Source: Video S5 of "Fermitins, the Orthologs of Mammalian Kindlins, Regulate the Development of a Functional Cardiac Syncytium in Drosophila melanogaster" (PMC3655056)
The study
The authors use RNAi, driven in heart muscle cells by Hand-Gal4, and a mutant to reduce Fermitin 1 and Fermitin 2, the fly relatives of the integrin-binding protein Kindlin-2. They then examine the structure and beating of the adult heart.

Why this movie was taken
It is a control recording for the analysis of how different regions of the heart move. The fly is from w1118 crossed with UAS-Fit1 VDRC; it carries the RNAi construct but no Gal4 driver to switch it on. Adult females aged 5-7 days were opened from the ventral side in artificial haemolymph to expose the heart, which lies along the dorsal cuticle, and abdominal segments A2 and A3 were filmed. This is a single greyscale videomicroscopy view of unlabelled tissue, with no fluorescent marker. It has 300 frames covering about 10 s (about 30 frames per second). No clock or scale bar is visible, and the orientation is not stated.

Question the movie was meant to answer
How does the heart move over time in this genotype, and how do movements in separate regions of the view relate to each other?

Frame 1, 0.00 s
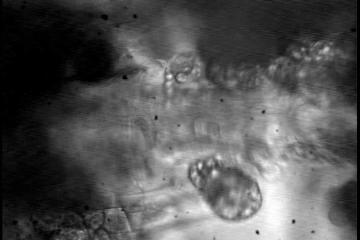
The adult fly heart is a contractile tube, here running lengthwise across the view between two flanks of granular cells. Its wall is one layer of striated cardiomyocytes wound helically around the lumen, so their shortening narrows it; longitudinal muscle fibres line the ventral face (PMC10822924), the side opened here, and probably give the fine lengthwise streaks over the tube. In work on other fly hearts, the beat is myogenic: calcium entry and release trigger contraction, gap junctions spread excitation, and haemolymph enters through ostia during relaxation. Alary muscles and matrix tether the tube, and integrin adhesions, which Fermitins help activate, couple myofibrils to that matrix and to neighbouring cells. Without a Gal4 driver, this fly should keep normal Fermitin levels, so it shows how well separate wall regions move together when those couplings are intact.

The large oval, vesicle-filled cell beside the tube is probably a pericardial nephrocyte, which filters haemolymph, and a smaller granular cell sits on the opposite flank. The polygonal cells farther out are probably fat body or oenocytes. Curved bands and a paired outline within the tube may be ostial or valve cells, since valve pairs form in segments A2 to A4 (PMC5044875), but this is uncertain. The wall and flank detail is smeared across the tube, so the wall is probably caught in mid-stroke; one frame cannot give its direction.

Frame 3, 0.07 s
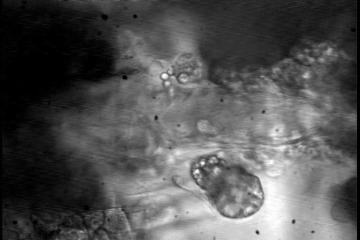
The cardiomyocytes are probably completing a contraction. Detail in the tube and flanking cells is smeared across the tube's long axis at 0.00 s, as expected if the wall is moving fast. By 0.03 s the wall beside the nephrocyte is a crisp lengthwise line, and the nephrocyte has moved closer to the tube's midline; both then shift little across the tube by 0.07 s. An inward stroke that ends in a brief hold fits shortening of the circumferential myofibrils rather than recoil, although the width before the stroke was not seen.

Over the same two frames the nephrocyte slides slightly along the tube, and the small opposite cell separates a little from its bright droplets, while the polygonal cells farther out barely move. Force from the cardiomyocytes is therefore reaching nearby cells, probably through matrix and suspensory fibres; the thin curved strand beside the nephrocyte may be one. The paired outline noted earlier resolves into a compact rounded body with a fainter partner, while the curved bands lose definition, weakening the ostial or valve reading. Both flanks change within the same few frames, but this is too brief to test synchrony.

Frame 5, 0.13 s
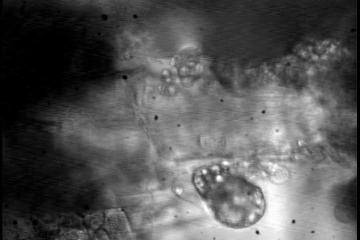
The heart wall is probably relaxing and the tube refilling. The wall edge beside the nephrocyte swings outward, pushing this cell away from the tube's midline, while the small cell on the opposite flank shifts the other way. Both flanks begin moving by 0.10 s and go farther by 0.13 s, so opposite sides recoil together within one frame interval. The nephrocyte travels less than the wall, and the polygonal cells stay almost still, which fits force fading through compliant connections. Underneath, cardiomyocyte calcium is presumably falling and crossbridges detaching, while stretched matrix and suspensory fibres pull the wall open; neither calcium nor tension is measured here.

This makes the earlier stroke more likely contraction, ending in the narrow state at 0.07 s. The rounded body moves with the nephrocyte-side wall and is still smeared, suggesting relaxation is unfinished. A curved band across the tube has sharpened again, so an ostial or valve cell remains possible, though a focus shift could also reveal it.

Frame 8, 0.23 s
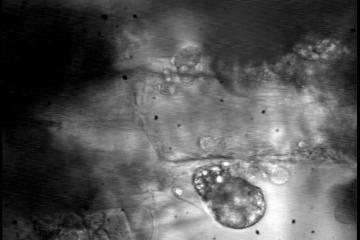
The heart wall has finished relaxing and now rests in diastole. Recoil ends by 0.17 s: the edge beside the nephrocyte turns from a smear into a firm line, the opposite edge sharpens beneath its droplet-filled cell in that same frame, and both then hold position through 0.23 s. Opposite sides of this segment therefore stop together to within about 33 ms, extending the synchrony seen during recoil. The abrupt stop suggests that wall elasticity and tethering balance once crossbridges have detached. Cytosolic calcium is presumably low, with the cardiomyocytes awaiting the next pacemaker depolarisation. Filling may continue, but no flow is visible.

The granular body inside the tube is clear again, with its fainter partner beside it. The pair settles with the wall, so it is probably attached, perhaps as cardiomyocyte nuclei or an ostial cell. The oblique band now meets the wall at a sharp corner, consistent with a cell boundary, valve or muscle strand.

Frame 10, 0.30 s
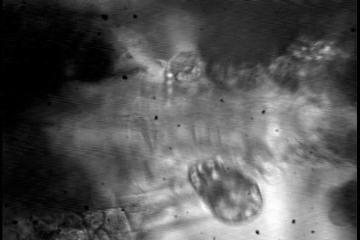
The cardiomyocytes have left diastole and begun a new contraction, and the first movement is along the tube. At 0.27 s tissue on both flanks has slid a little in the same lengthwise direction, before either wall has moved inward; the edge beside the nephrocyte even shifts very slightly outward. A neighbouring segment may have contracted first, tugging this one and perhaps pushing haemolymph into it, or the ventral longitudinal fibres may have shortened; neither cause is visible. By 0.30 s both edges have smeared across the tube, with the small flank cell and the nephrocyte drawn toward the midline. Both sides therefore narrow within the same frame or so, presumably because gap junctions spread one depolarisation and calcium rise through the segment.

The near and far ends of the nephrocyte move by the same amount, so the pull carries the whole cell and is lost between it and the nearly still polygonal cells. The rounded body streaks inward with the wall, supporting attachment.

This inward stroke supports reading the 0.10–0.17 s movement as relaxation and the 0.00 s stroke as contraction. If so, one cycle lasts roughly 0.3 s, about 3 beats per second, with diastole near 0.1 s; that rests on a single interval.

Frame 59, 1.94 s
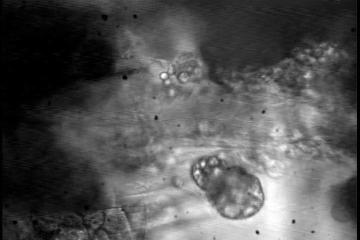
The heart is still beating steadily, with no sign of drift in rhythm, stroke or attachment after several more cycles, so the pacemaker and the wall's mechanical recovery are stable over this interval. The stroke at 1.84 s closely repeats that at 0.30 s, 1.54 s earlier, which fits five beats of about 0.31 s and supports the earlier estimate of about 3 per second.

Within the latest beat, the wall opens by 1.67 s, rests until about 1.81 s, then closes on both flanks together by 1.87 s. The cardiomyocytes hold this narrower state through 1.91 s; renewed blurring at 1.94 s suggests relaxation is starting. The rounded pair follows the wall inward and back, strengthening the case that it is attached. The oblique band sharpens in each diastole, so it is probably a fixed cell boundary or valve that shifts focus during contraction. Repeatable, matched motion suggests intact cell coupling and anchorage, though neither is measured here.

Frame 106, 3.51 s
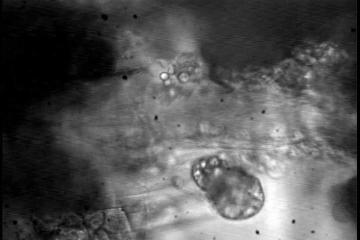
The heart has kept its rhythm and stroke through about five more beats. The contraction at 3.41 s comes 1.57 s after the one at 1.84 s, matching a period near 0.31 s, so pacemaking and relaxation remain stable. The cardiomyocytes relax in about two frames, opening both flanks together by 3.28 s, rest through at least 3.34 s, then close together by 3.44 s.

The contracted state is not a still hold. Between 3.44 and 3.51 s the wall-attached pair and the nephrocyte slide back along the tube, the small flank cell's droplets spread lengthwise, and the strand beside the nephrocyte passes through focus. The nephrocyte reaches its innermost position at 3.48 s and has recovered about a fifth of its inward travel by 3.51 s. Lengthwise tension therefore seems to ease before the tube opens, perhaps because a neighbouring segment is already relaxing. The state at 3.51 s closely matches 1.94 s, which supports reading that moment as the start of relaxation.

In diastole, granular discs are sharp near both walls and move with them, so they are probably cardiomyocyte nuclei, though unlabelled tissue cannot confirm it.

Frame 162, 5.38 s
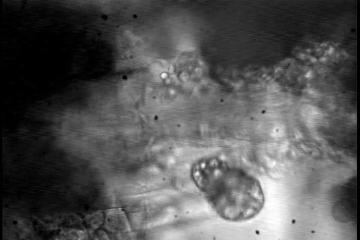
The heart is still beating with the same period and state. The contraction at 5.28 s comes 1.87 s after the one at 3.41 s, which fits six beats of about 0.31 s, so pacemaking and recovery between beats show no drift. In this beat the tube rests wide from 5.15 to at least 5.22 s. By 5.32 s both wall edges have moved inward and sharpened, narrowing the tube by roughly a third, presumably as circumferential myofibrils shorten.

Relaxation again starts slowly, and mainly along the tube. From 5.32 to 5.35 s the wall-attached body slides lengthwise with little outward movement; by 5.38 s it begins to streak across the tube and the flank droplets move away from the midline. A beat earlier, fast recoil followed this stage within two frames, so the lengthwise slide seen in earlier beats belongs to the opening phase of relaxation. Falling calcium probably lets force decline gradually before elastic recoil dominates. The nephrocyte has recovered over a quarter of its inward travel by 5.38 s, still following the wall, so its mechanical link appears unchanged.

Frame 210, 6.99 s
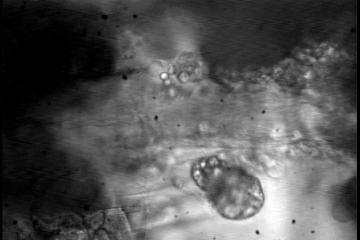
The heart keeps the same stroke, but its rhythm gives a first hint of slowing. The contraction at 6.89 s comes 1.61 s after the one at 5.28 s, about 0.32 s per beat over five beats, and the beats near 6.2–6.6 s are about 0.33 s apart, against 0.31 s earlier. The change is small enough to be ordinary beat-to-beat variation.

This beat supports the two-stage relaxation. Both flanks are drawn in by 6.92 s; the wall-attached body then slides along the tube through 6.99 s, moving only slightly outward as the opposite droplets begin to leave the midline. One beat earlier, the body was farther out and streaking at 6.69 s, and the wall was fully open by 6.72 s. Relaxation therefore starts slowly, with the lengthwise shift easing first, and most of the wall's opening follows within about one frame. Probably, crossbridges resist stretch until enough detach, then stored elastic tension opens the tube.

The strand beside the nephrocyte sharpens only at 6.96 s within systole, suggesting the tissue also moves in depth. The nephrocyte still follows the wall, so anchorage appears unchanged.

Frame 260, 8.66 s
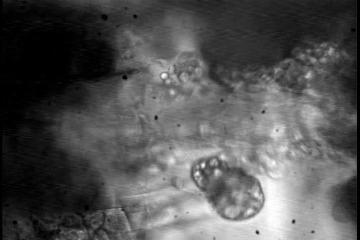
The heart still contracts with the same stroke, but its rhythm is slowing slightly. The contraction at 8.56 s comes 1.67 s after the one at 6.89 s, about 0.33 s per beat over five beats, against 0.31 s early on. The contracted part of each beat still lasts about 0.12 s, so the added time lies between strokes, while the wall is open. Pacemaker cells may be taking longer to reach threshold as the exposed preparation ages, or this may be normal variation; the frames cannot separate these.

Within the beat, both flanks are open by 8.39 s, rest through at least 8.49 s and are drawn in by 8.60 s. The wall-attached pair then slides along the tube with little outward movement until 8.66 s, when it streaks across the tube while the opposite droplets move away from the midline, repeating the slow first stage of relaxation. Both sides and the nephrocyte still move in step, so the slowing has not visibly disturbed coupling or anchorage.

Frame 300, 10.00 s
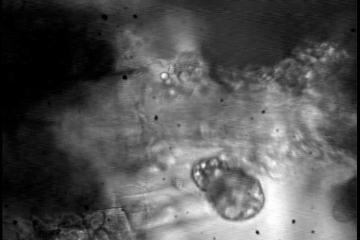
The heart is still contracting in step across its two flanks, and the slower rhythm persists. The contraction at 9.90 s comes 1.34 s after the one at 8.56 s, about 0.335 s per beat over four beats. From 5.28 s onward the average is near 0.33 s, against 0.31 s before. The contracted phase keeps its length, so it is the rest between strokes that has grown, pointing to a later trigger rather than a weaker or slower contraction. Slower pacemaker depolarisation in the exposed heart is possible, but ten seconds cannot exclude ordinary variability.

Both wall edges finish recoil together at 9.73 s, rest through at least 9.83 s and are drawn inward by 9.93 s. The wall-attached pair then slides along the tube and streaks across it at 10.00 s as the opposite droplets spread away from the midline, so relaxation is starting, probably as crossbridges detach. Stroke, recoil and nephrocyte movement repeat almost unchanged, so the slowing appears to affect beat timing rather than coupling or anchorage, as expected with Fermitins undepleted; neither link is measured directly.

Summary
The adult heart pumps as a tube of cardiomyocytes wound around the lumen. Their shortening draws both walls inward, and elastic wall and matrix connections probably help reopen the tube. The first stroke, already under way at 0.00 s, ends by 0.07 s. The walls recoil until 0.17 s, rest through 0.23 s, and begin contracting again near 0.27–0.30 s. Each contraction narrows the segment by roughly a third. A small slide along the tube precedes each narrowing (0.27 s). It reverses before the tube opens (3.44–3.51 s, 5.32–5.38 s, 6.92–6.99 s), and a quick recoil follows, probably as crossbridges detach. Calcium and tension were not measured.

The heart makes 32 contractions with no missed beat and nearly constant nephrocyte displacement. The period lengthens from about 0.31 s in the first half to 0.33 s near the end. The contracted part of the beat stays near 0.12 s, so the extra time is spent with the tube open. Similar tissue positions at 1.94, 6.99 and 10.00 s show that stroke shape persisted while rate fell slightly. Without a Gal4 driver, Fermitin levels should be normal.

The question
The movie answers this partly. It clearly shows a regular heart, beating about 3.1 times per second, whose opposite walls move inward and outward together. They stop together at 0.17 s, start contracting within about one frame at 0.27–0.30 s, and repeat this at 3.28–3.44 s and 9.73–9.93 s. Lengthwise, both flanks shift the same way, just before they close. The nephrocyte follows its adjacent wall on every beat, moving as a whole by about 60% of the wall's travel, while outlying polygonal cells barely move.

Synchrony is established only to about one frame (33 ms) in any single beat; blur and focus changes hide shorter delays. Conduction along the tube was not resolved, although the early lengthwise tug hints that contraction may begin in a neighbouring segment. A Fermitin effect cannot be judged without knockdown movies.

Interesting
1. The beat slows by about 6% while displacement and contraction time stay constant. Pacemaker cells may take longer to reach threshold as the exposed heart ages or loses haemolymph factors. I am confident of the trend here, but not its cause: another control heart in this study (w1118, Video S9) beats about every 0.47 s without a clear trend. Longer recordings with fresh or warmed saline, plus electrical recording, would test this.

2. Lengthwise motion leads transverse motion in both contraction and relaxation. The same lengthwise tug precedes narrowing in the w1118 control. An earlier contraction in a neighbouring segment, or shortening of the ventral longitudinal muscle, could cause it. The order is secure here; the cause is a guess. High-speed imaging with a calcium indicator over several segments, and removing the longitudinal fibres or alary muscles, would separate these and would also test whether crossbridge detachment sets the quick recoil.

3. The nephrocyte is pulled on every beat, and a thin strand with a bright bead lies against it (0.23 s). Movement might help stir haemolymph at its filtration surface. The displacement is certain; the cell's identity, the strand's attachment and any benefit are not. Nephrocyte and collagen markers, strand ablation, and tracer uptake in beating versus arrested hearts would test this.

